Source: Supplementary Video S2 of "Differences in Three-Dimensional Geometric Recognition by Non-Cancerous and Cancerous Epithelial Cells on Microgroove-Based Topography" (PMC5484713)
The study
The authors culture several non-cancerous and cancerous human cell lines on transparent silicone (PDMS) surfaces moulded into microgrooves, film them, and measure speed and persistence (distance travelled before a change of direction) on flat areas and at the groove walls. They also vary wall angle, stain actin and vinculin, and test genetic variants and inhibitors.

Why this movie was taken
It is one of a set with one cell line per movie. This one shows RWPE1, a non-cancerous human prostate epithelial line, with no drug treatment. The PDMS is coated with fibronectin; grooves are 100 µm wide and 40 µm high. It is a single transmitted-light view at 10x with no fluorescent marker. The two dark horizontal lines are presumably the groove walls; the frames do not label which areas are groove floor and which are raised plateau. Cells were seeded for 2 h, washed, and kept 4 h in fresh medium before imaging. Images were taken every 5 min for 990 min (198 frames); there is no printed clock or scale bar.

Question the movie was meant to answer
How do these cells move on the flat areas and at the groove walls, and what do they do on meeting a wall?

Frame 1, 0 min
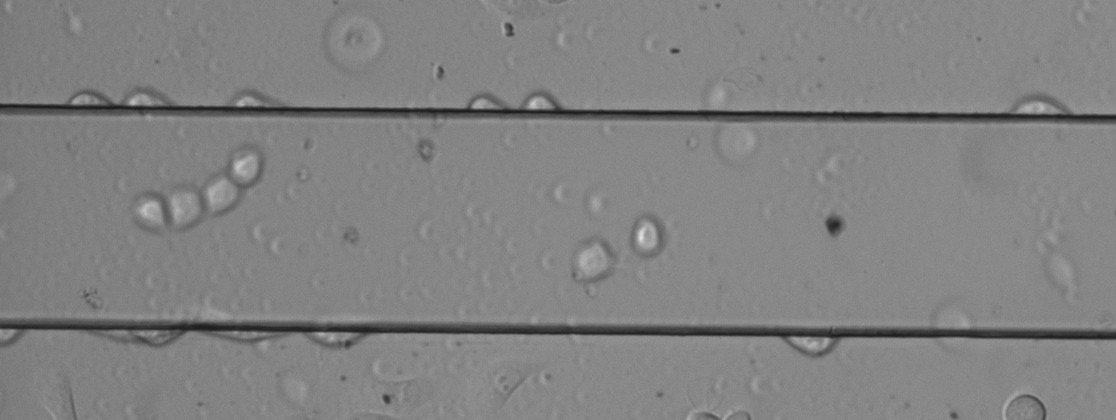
RWPE1 prostate epithelial cells crawl by pushing out actin-driven lamellipodia, gripping fibronectin through integrin adhesions and pulling the body forward with actomyosin. As epithelial cells, they can also bind one another through cadherins. Here they must do this on stiff, fibronectin-coated PDMS with abrupt 40 µm steps. The movie asks whether a wall stops, turns or guides a cell compared with its wandering on the flat, and whether the cell climbs it or runs along it.

About six hours after seeding began, the cells are attached but unevenly spread. On the flat strip between the walls, four compact cells touch in a short chain, and two more lie close together; of these, the bright, oval one is still tall and rounded, while its angular neighbour is probably starting to spread. None has an obvious broad leading edge.

Many other cells already lie against the walls, all on the outer sides of the strip. Their domed bodies are pressed to the wall and several taper along it, as expected if they are adhering to two surfaces in a corner. That one-sidedness suggests the outer regions are groove floor and the central strip is plateau, but this is a guess. One frame cannot show whether these cells migrated to the wall or settled there, or whether they are moving.

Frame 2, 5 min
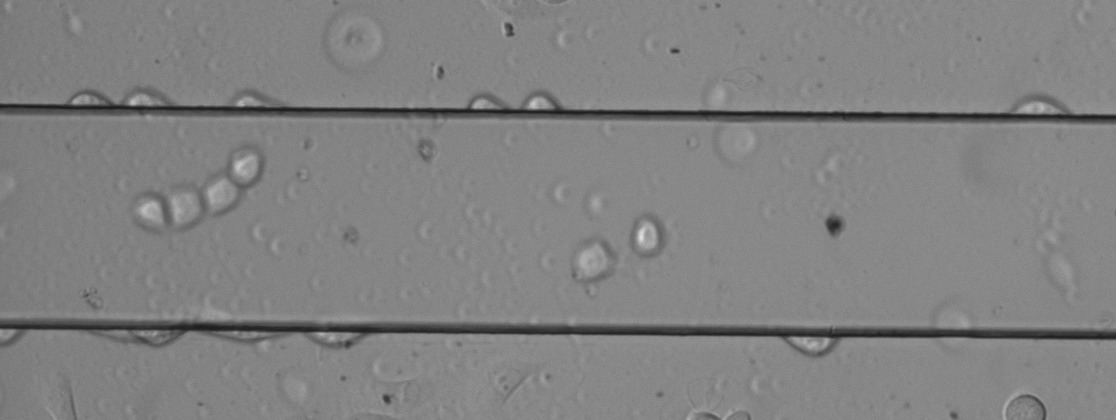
The cells show no movement here, but that tells us nothing about their migration, because this picture repeats the first with only fresh image noise. The chain of four, the nearby pair and every wall-bound cell, including the one magnified at the wall, keep exactly the same place and outline.

A truly later view should differ. Epithelial cells crawling at 0.5 µm/min, an ordinary pace, would shift by 2-3 µm in five minutes, and even a resting cell usually ruffles its edge as lamellipodia extend and withdraw. Neither appears anywhere, on the flat or at the walls, so the cells cannot be called paused, unpolarised or held back by their neighbours. The chain cells may still restrain one another through cadherin contacts, and corner adhesion may still confine the wall cells, but both ideas must wait for a picture taken later.

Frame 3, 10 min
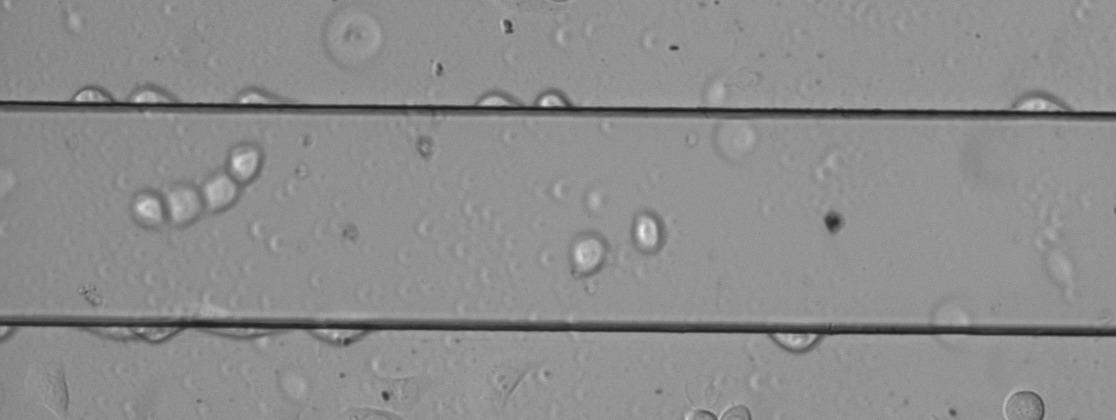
Several wall-bound cells are now crawling along their walls, while the cells on the flat strip barely travel. Along one wall, two neighbours advance in the same direction by about 5 µm (taking the strip as roughly 100 µm wide) and keep their spacing; some cells further back make smaller moves the same way. On the opposite wall, one domed cell travels slightly farther in the reverse direction. These are real displacements relative to fixed surface marks, so at least these wall cells already have a front and a rear.

All stay pressed to the wall without visibly crossing it. Adhesion in the corner probably confines protrusion to the wall axis, and some movers taper at the forward end, consistent with a leading protrusion. The opposed directions argue against a shared drift or flow.

On the flat, the chain holds together. The angular cell draws in its edge and rounds up while one corner stays near its former position, probably contraction against a lingering adhesion, which weakens my guess that it was spreading.

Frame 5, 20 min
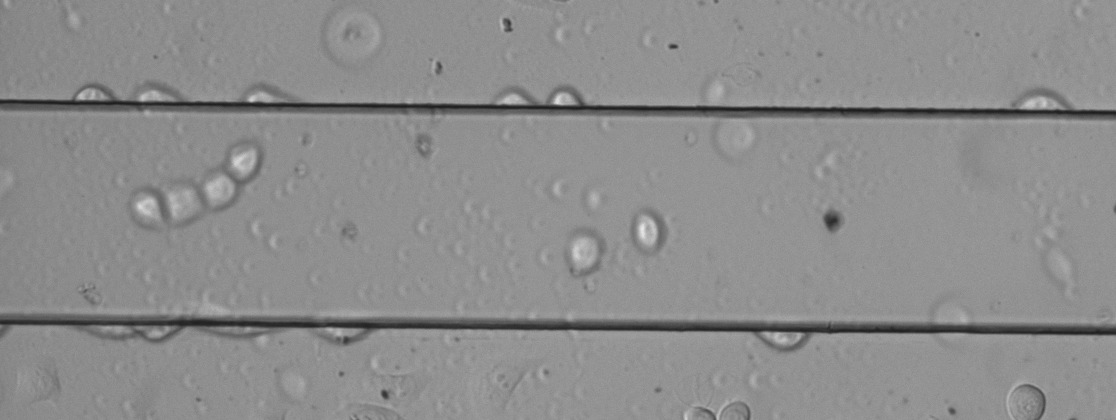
The wall-bound cells keep crawling in the directions they had already chosen, so their front-rear polarity is lasting rather than flickering. Along one wall, the two neighbours advance another 6-7 µm or slightly more, keeping roughly their spacing, and a tapered cell behind them gains about half that. Across the strip, the domed cell goes about 6 µm the other way. Rac-driven actin assembly probably stays focused at one end while actomyosin retracts the other. Each cell still hugs its wall, but some others there barely move, so wall contact alone does not set speed.

On the strip, the chain remains joined with slight reshaping, and the angular cell shifts only about 1 µm, its corner apparently still anchored. Flat surface does not forbid movement, though: a thin cell on the outer area broadens and shifts by several micrometres, probably extending a lamella.

The 15 min picture repeats 10 min, so motion is resolved only in 10 min steps.

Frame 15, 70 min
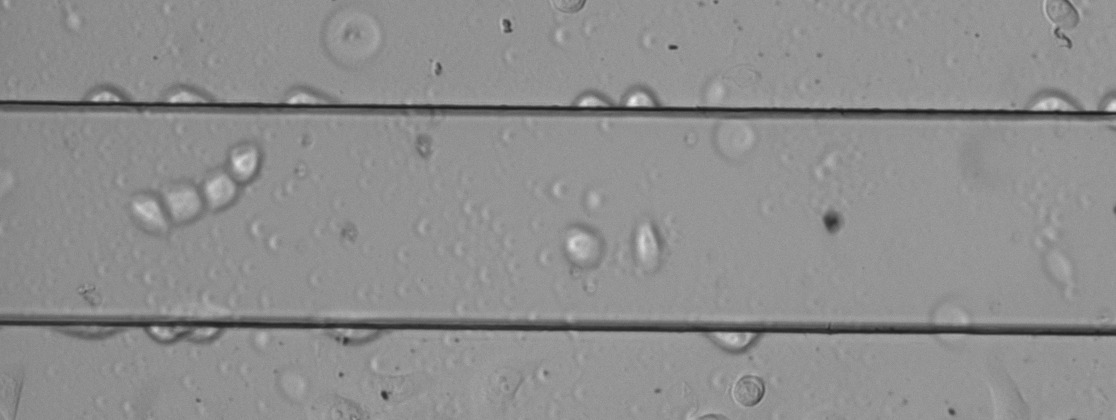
Lasting polarity along the wall is now the clearest pattern: over these 50 minutes most wall-bound movers keep their headings. The two leading neighbours cover about 35 µm at a steady 0.7 µm/min, the tapered cell behind them about half that, and the domed cell opposite about 23 µm the other way. Corner adhesion probably channels protrusion along one axis. On that opposite wall, one long, thin cell also travels, about 20 µm, shortening into a compact dome until it meets a neighbour that has hardly moved.

On the strip, the chain stays joined. Between 45 and 55 min the angular cell lets go of its anchored corner and rounds up, supporting a lingering adhesion. Its oval partner then lengthens into a spindle with a thin lamella, shifting only about 7 µm.

On the outer area, a round cell completes a visible cytokinesis: it is furrowed by 30 min and two round daughters by 40 min. By 50 min a thin, fan-shaped cell lies in their place, probably a daughter re-adhering and spreading within about ten minutes.

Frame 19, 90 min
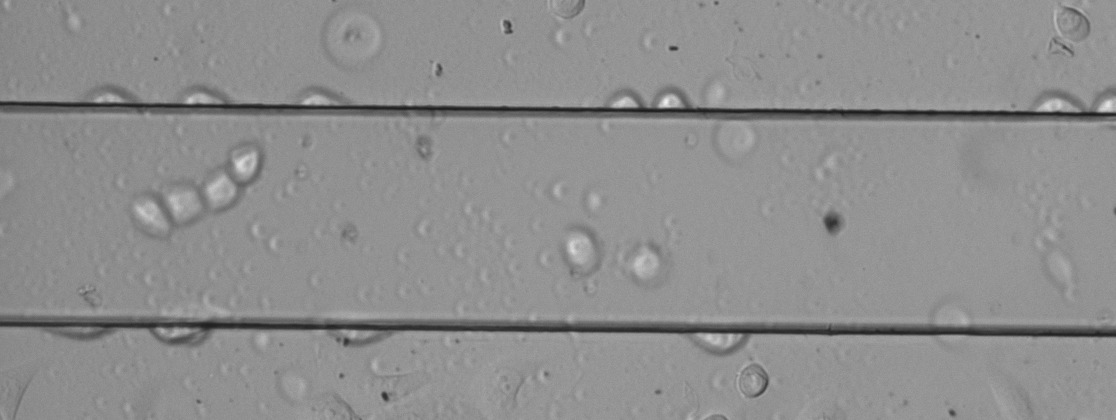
The wall-bound leaders keep their heading and pace while changing shape. The two neighbours advance another 14-15 µm, still about 0.7 µm/min. The rear one's forward taper shortens into a dome as its body catches up, fitting protrusion followed by actomyosin contraction. The tapered cell behind them gains about 7 µm, and the domed cell opposite about 8 µm the other way. None crosses its wall. On that opposite wall, the recently compacted cell keeps moving into its neighbour, which now edges toward it, until the two share one overlapping outline with the newcomer's paler edge just visible beyond; wall-bound cells can evidently stack.

On the strip, the spindle cell gives up its extended shape. Its trailing tip draws in as it becomes a teardrop, then nearly round, while its body shifts about 9 µm toward the nearer wall. The tip moves farther than the front, so release of a rear adhesion and recoil probably contribute more than steady crawling. The chain hardly travels. Lasting polarity thus remains clearer at the walls, though these few flat cells are mostly in contact or rounded. Images refresh only every 10 min, so finer timing is unresolved.

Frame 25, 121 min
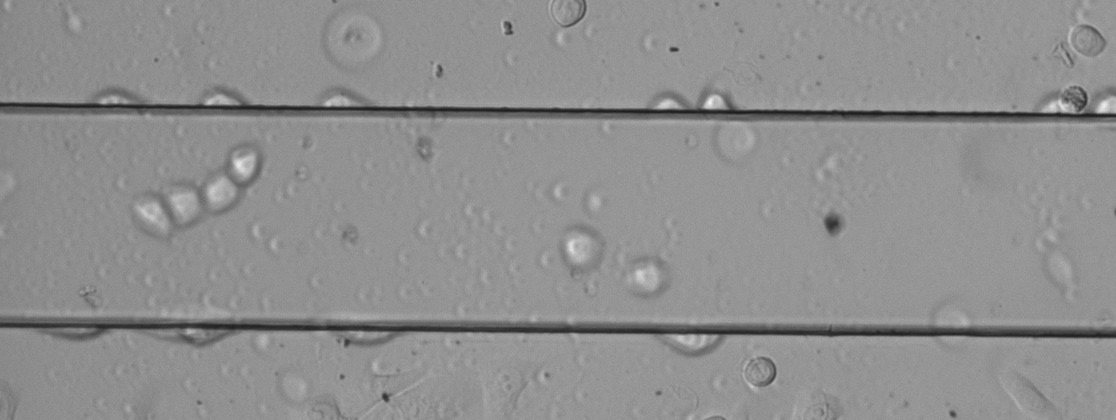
The wall-bound cells hold their front-rear polarity without a pause: the two leaders cover another 20 µm at the same 0.7 µm/min, and the tapered cell behind them about 10 µm. On the opposite wall, the domed cell goes about 12 µm the other way, while a long, thin cell creeps several micrometres toward it. Because one wall carries both headings, the wall seems to supply an axis but not a direction, which each cell probably sets internally. The crowded pair there stretches out again along the wall, so its compaction was temporary.

On the strip, the former spindle cell, now round, keeps moving toward the nearer wall, about 6 µm in small steps. Since its tail had already retracted, recoil alone cannot explain this; it probably crawls with small, unresolved protrusions. Its partner and the chain stay put.

A round, granular cell enters the view at about 1 µm/min and reaches a wall-bound dome, overlapping it; this is probably weakly adherent movement.

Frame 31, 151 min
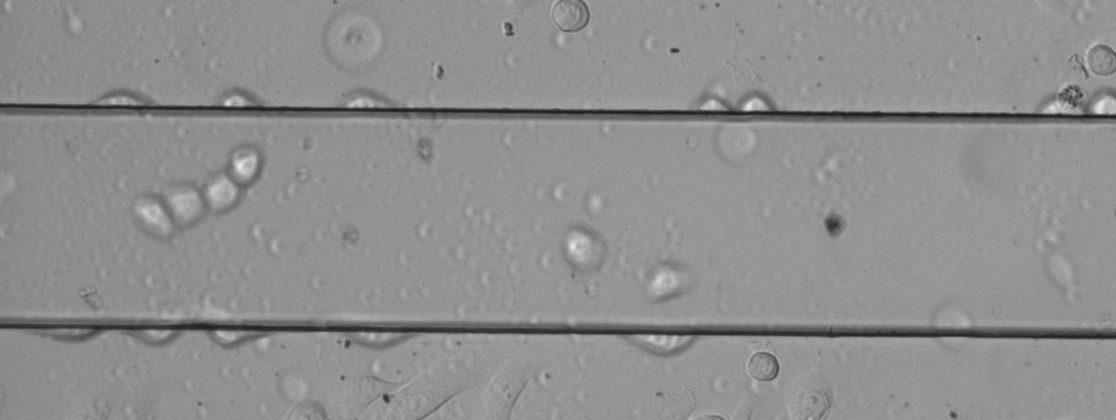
The wall-bound cells keep their polarity, and a head-on meeting most likely ends in passing. On the opposite wall, the overlapping pair stretches out with a taper at each end and parts into two distinct domes by about 141 min, about 35 µm apart at 151 min. Before the overlap the sharp-edged cell lay on one side and the paler one on the other; afterwards they have changed sides, and each continues on the heading it had before. Sliding past at different heights on the wall, or one over the other, explains this better than contact inhibition of locomotion, though unlabelled cells could be confused. Any junction between them was weak or brief. The two leaders add another 19-21 µm at 0.7 µm/min, the rear one closing slightly. The domed cell opposite gains about 12 µm, and the thin cell ahead about 6 µm, narrowing their gap for a likely meeting.

On the strip, the round cell becomes oval and shifts 8-10 µm, now mostly parallel to the walls. It changes course while still about 20 µm from the nearer one, so contact did not turn it. Its partner puts out a thin lamella on one side but barely moves. The chain stays put.

The granular cell loses its smooth outline, possibly dying.

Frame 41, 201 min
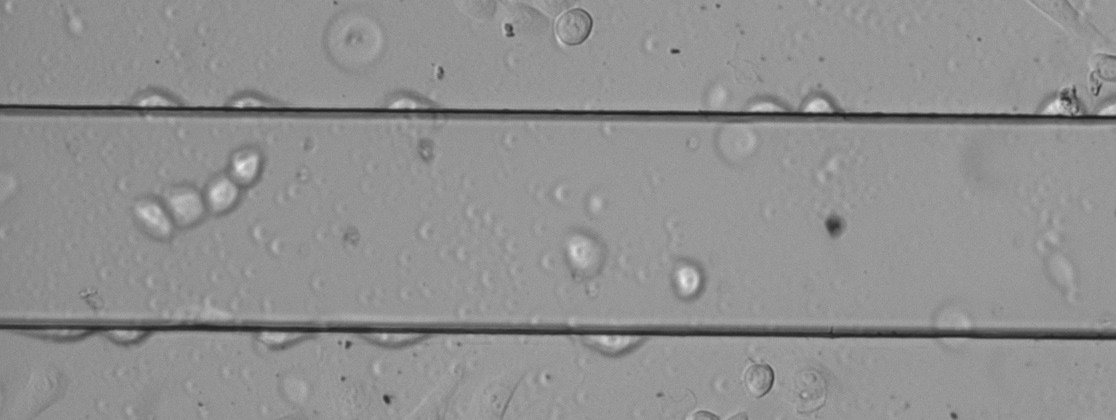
The cells parted from the crowded pair keep going in opposite directions along their wall: one moves about 14 µm, the other about 22 µm, doubling their separation to roughly 70 µm. Both are still on the headings they had before they met, so their polarity outlasted the contact, as expected if they passed without repolarising. The faster one now gains on the thin cell ahead, which moves only about 7 µm the same way, while the domed cell approaches that cell from the other side (about 24 µm).

On the other wall, the leaders continue about 28 and 24 µm, slightly slower than before (0.5-0.6 µm/min). The rear one lengthens and falls a little behind. The tapered follower gains about 19 µm, so its pace is no longer half theirs. None crosses.

On the strip, the oval cell draws in its lamella and compacts, gaining about 10 µm, mostly early, then slowing. Shrinking adhesion and protrusion probably cost it traction. Its partner and the chain stay put.

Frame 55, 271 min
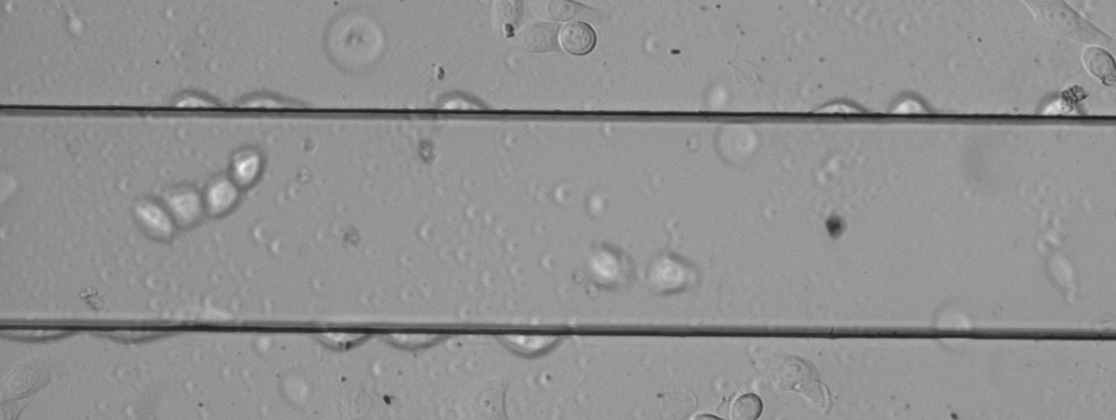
The wall-bound cells mostly keep their headings, but one now loses its way. On one wall the leaders cover about 40 and 32 µm, so the rear one keeps falling behind as it alternates between compacting and lengthening, and the follower gains about 24 µm. On the opposite wall the domed cell advances about 38 µm and the faster cell from the parted pair about 29 µm, both closing on the slower, thinner cell between them from opposite sides. The other cell of the pair stops near a neighbour and flattens along the wall, with its centre shifting slightly back. Its polarity had survived one meeting but stalls here, perhaps because this neighbour blocks the wall ahead.

On the strip, the compact cell respreads into a broad, thin-edged shape and moves about 8 µm toward its partner. The partner, nearly stationary until about 236 min, then moves roughly 10 µm toward it and off its old site. Renewed adhesion and lamellar protrusion probably restored traction; attraction between them is unproven. The chain stays put.

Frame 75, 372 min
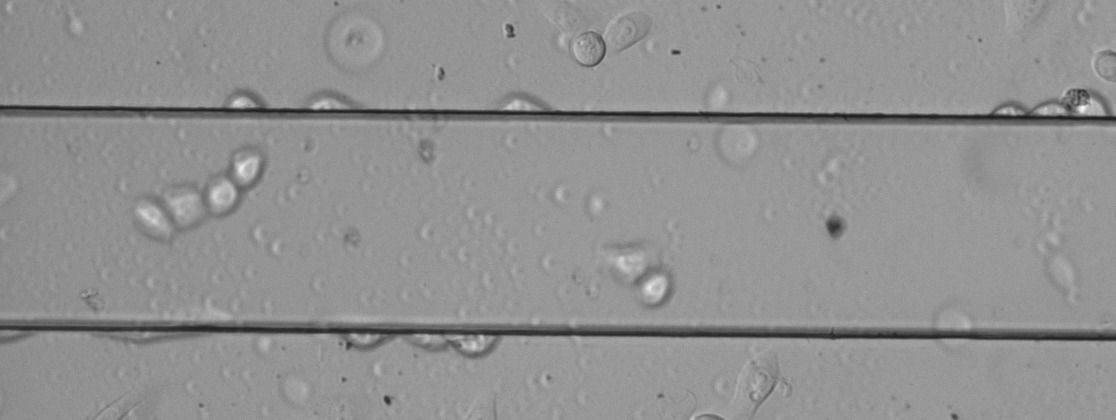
The wall-bound cells are now running into one another, and for the moment they queue rather than turn back. On one wall the two leaders cover about 65 and 79 µm. The rear one lurches forward as it compacts early on, so its falling behind was temporary. Both slow after about 337 min, from 0.8-0.9 to roughly 0.4-0.6 µm/min, as they near a slower cell ahead, until all three lie nearly end to end. On the opposite wall the domed cell meets the thin cell and its speed about halves, yet it keeps pressing forward and starts to overlap it, while the third cell closes from behind. Confined to one axis, these cells have little room to sidestep, and blocked protrusion probably slows them. Contact alone has not reversed any of them during this interval.

On the strip the two single cells converge and touch by about 337 min. One then spreads a broad, thin edge away from the contact, while the other rounds up and slips toward the nearer wall, probably by contraction. The chain stays put.

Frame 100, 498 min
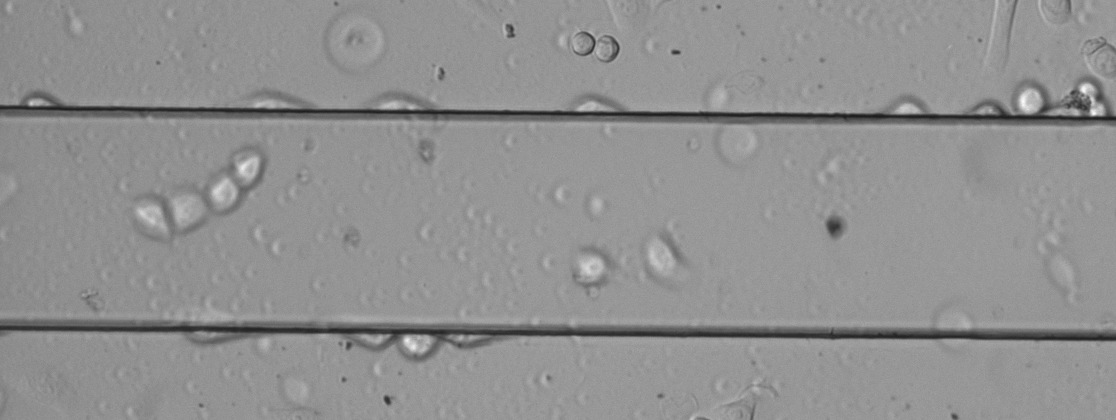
Contact now turns wall cells around. The two leaders push a few micrometres farther into the blocked queue, then reverse after about 412 min. The rearmost, with free wall behind it, compacts first and goes about 48 µm back, speeding up to roughly 0.9 µm/min; its partner follows, about 34 µm. This fits contact inhibition of locomotion: blocked protrusion probably collapses and a new front forms on the free side. A large round cell rises beside the granular body and comes along behind them, so pushing may contribute.

Next to that queue, another cell's body bulges about 11 µm beyond the wall line on the strip side from about 402 min and withdraws by about 452 min, the first sign that a cell can reach the rim; crowding may have squeezed it up.

On the opposite wall, the domed cell overlaps the thin cell and emerges beyond it by about 432 min, a clear passing. It then slows against the third cell.

On the strip, the touching pair pivots around its contact and separates by about 477 min, having swapped sides; adhesion between them is weak, while the chain stays joined. On the outer area, a round cell pinches into two between 392 and 412 min; both halves remain round and adjoining.

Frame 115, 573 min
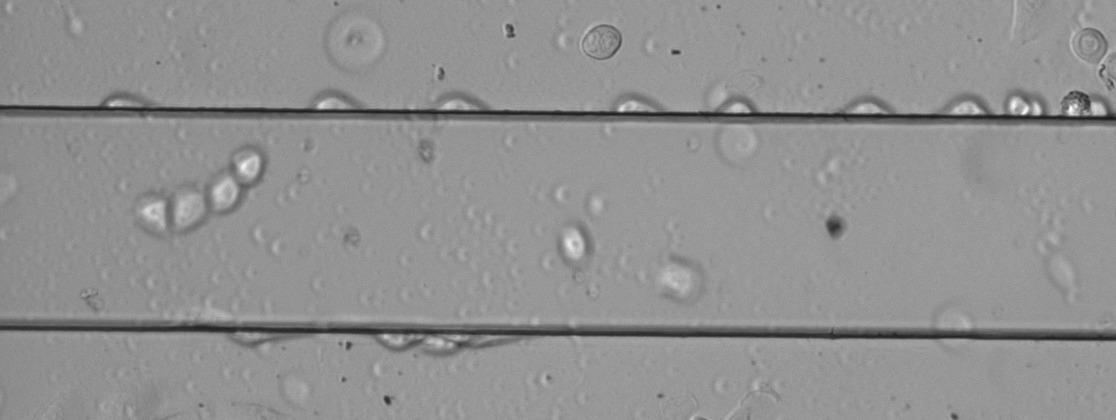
The reversed wall cells now have strong, lasting polarity: the rearmost leader covers about 79 µm at 1 µm/min and its partner about 55 µm. This supports contact-triggered repolarisation more than passive pushing, since both outrun the round cell behind. Four cells ahead crawl the other way, 17-37 µm, setting up another head-on meeting. A third cell follows the leaders: it advances from beside the granular body, forms a dome by about 503 min, overlaps the round cell and emerges on its far side by about 538 min. The round cell becomes lobed as this happens and by about 558 min is two small, touching round bodies, probably a mitotic cell dividing, although the overlap hides the furrow.

On the opposite wall, a bulging cell flattens alongside its neighbours and the crowded group shifts only about 10 µm.

On the outer area, the two round halves become one large cell by 563 min, with two nucleus-like outlines side by side. Most likely the midbody link persisted and the furrow regressed, leaving a binucleate cell, though fusion is possible.

On the strip, the separated pair moves apart to about 50 µm, one stalling after 523 min. The chain stays put.

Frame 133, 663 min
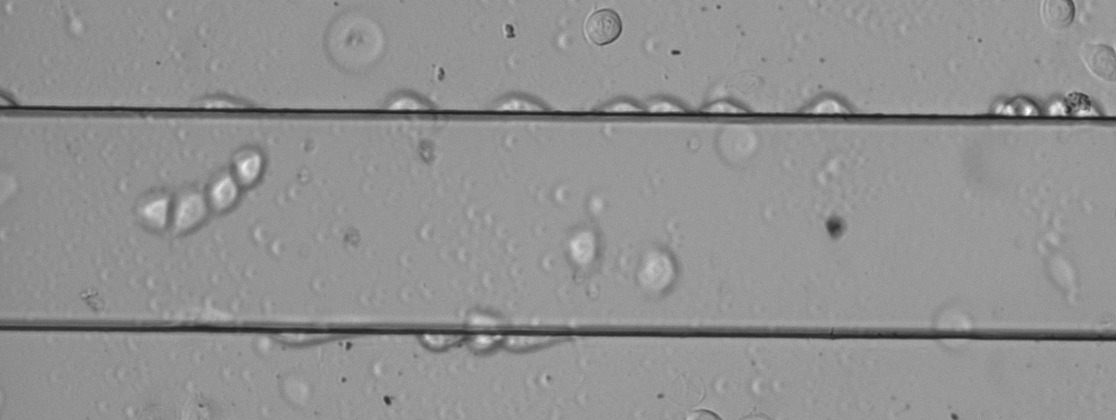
The two groups on one wall have now met head-on, and contact again does not simply reverse them. The rearmost leader covers about 25 µm and touches an oncoming cell that has almost stalled. Their outlines overlap by about 620-648 min, the leader's darker edge moving from the near to the far side, then part into two domes by 663 min. The outward jump of about 13 µm matches the leader's earlier speed, so it probably slid past, though the oncoming cell may instead have repolarised. The partner and the dome behind it follow with about 65 µm each, keeping their polarity, while three cells approach with 27-46 µm. Beside the granular body, another cell begins to slide over the two small round bodies.

On the opposite wall, the group creeps about 20 µm. One crowded cell rounds up, and from about 613 min a growing lobe straddles the wall line, as another cell's did earlier. Climbing to the rim, neighbours squeezing it upward and rounding before mitosis are all possible.

On the strip, the broad cell elongates, rounds and returns about 9 µm, narrowing the pair's gap to about 36 µm. Heading reversals thus occur on the flat without visible contact. The chain stays joined.

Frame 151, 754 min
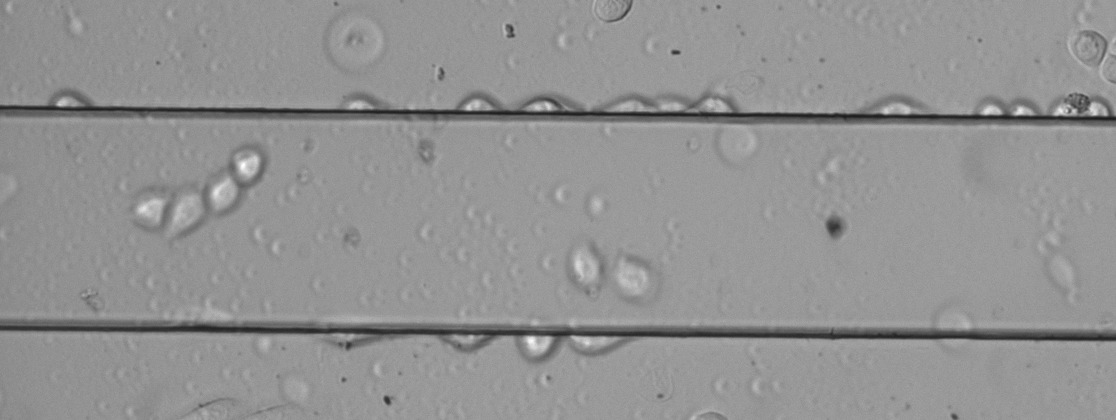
The cell straddling the wall does not climb it. Between 663 and 754 min it moves about 25 µm along the wall with its neighbours; its lobe on the strip side persists to about 704 min, then shrinks until the whole rounded cell lies outside by 754 min. The excursion was temporary; weak adhesion of the lobe or release from crowding could explain the return.

On the opposite wall, head-on meetings mostly become overlaps. The leader slows and is stacked with an oncoming cell from about 724 min, still unresolved. Its partner's sharp outline slides across the stalled cell's paler one and reappears as a tapered dome on the far side by 754 min, still on its old heading, so passing fits better than rebound. The dome behind gains about 53 µm. Another cell passes completely over the two small round bodies beside the granular body by about 704 min, leaving both in place, and covers about 46 µm the same way after 678 min, so free wall ahead probably sustains polarity.

On the strip, the broad cell approaches its partner, narrowing their gap from 36 to about 18 µm by 724 min, then they separate slightly without clear adhesion. The chain stays joined and put.

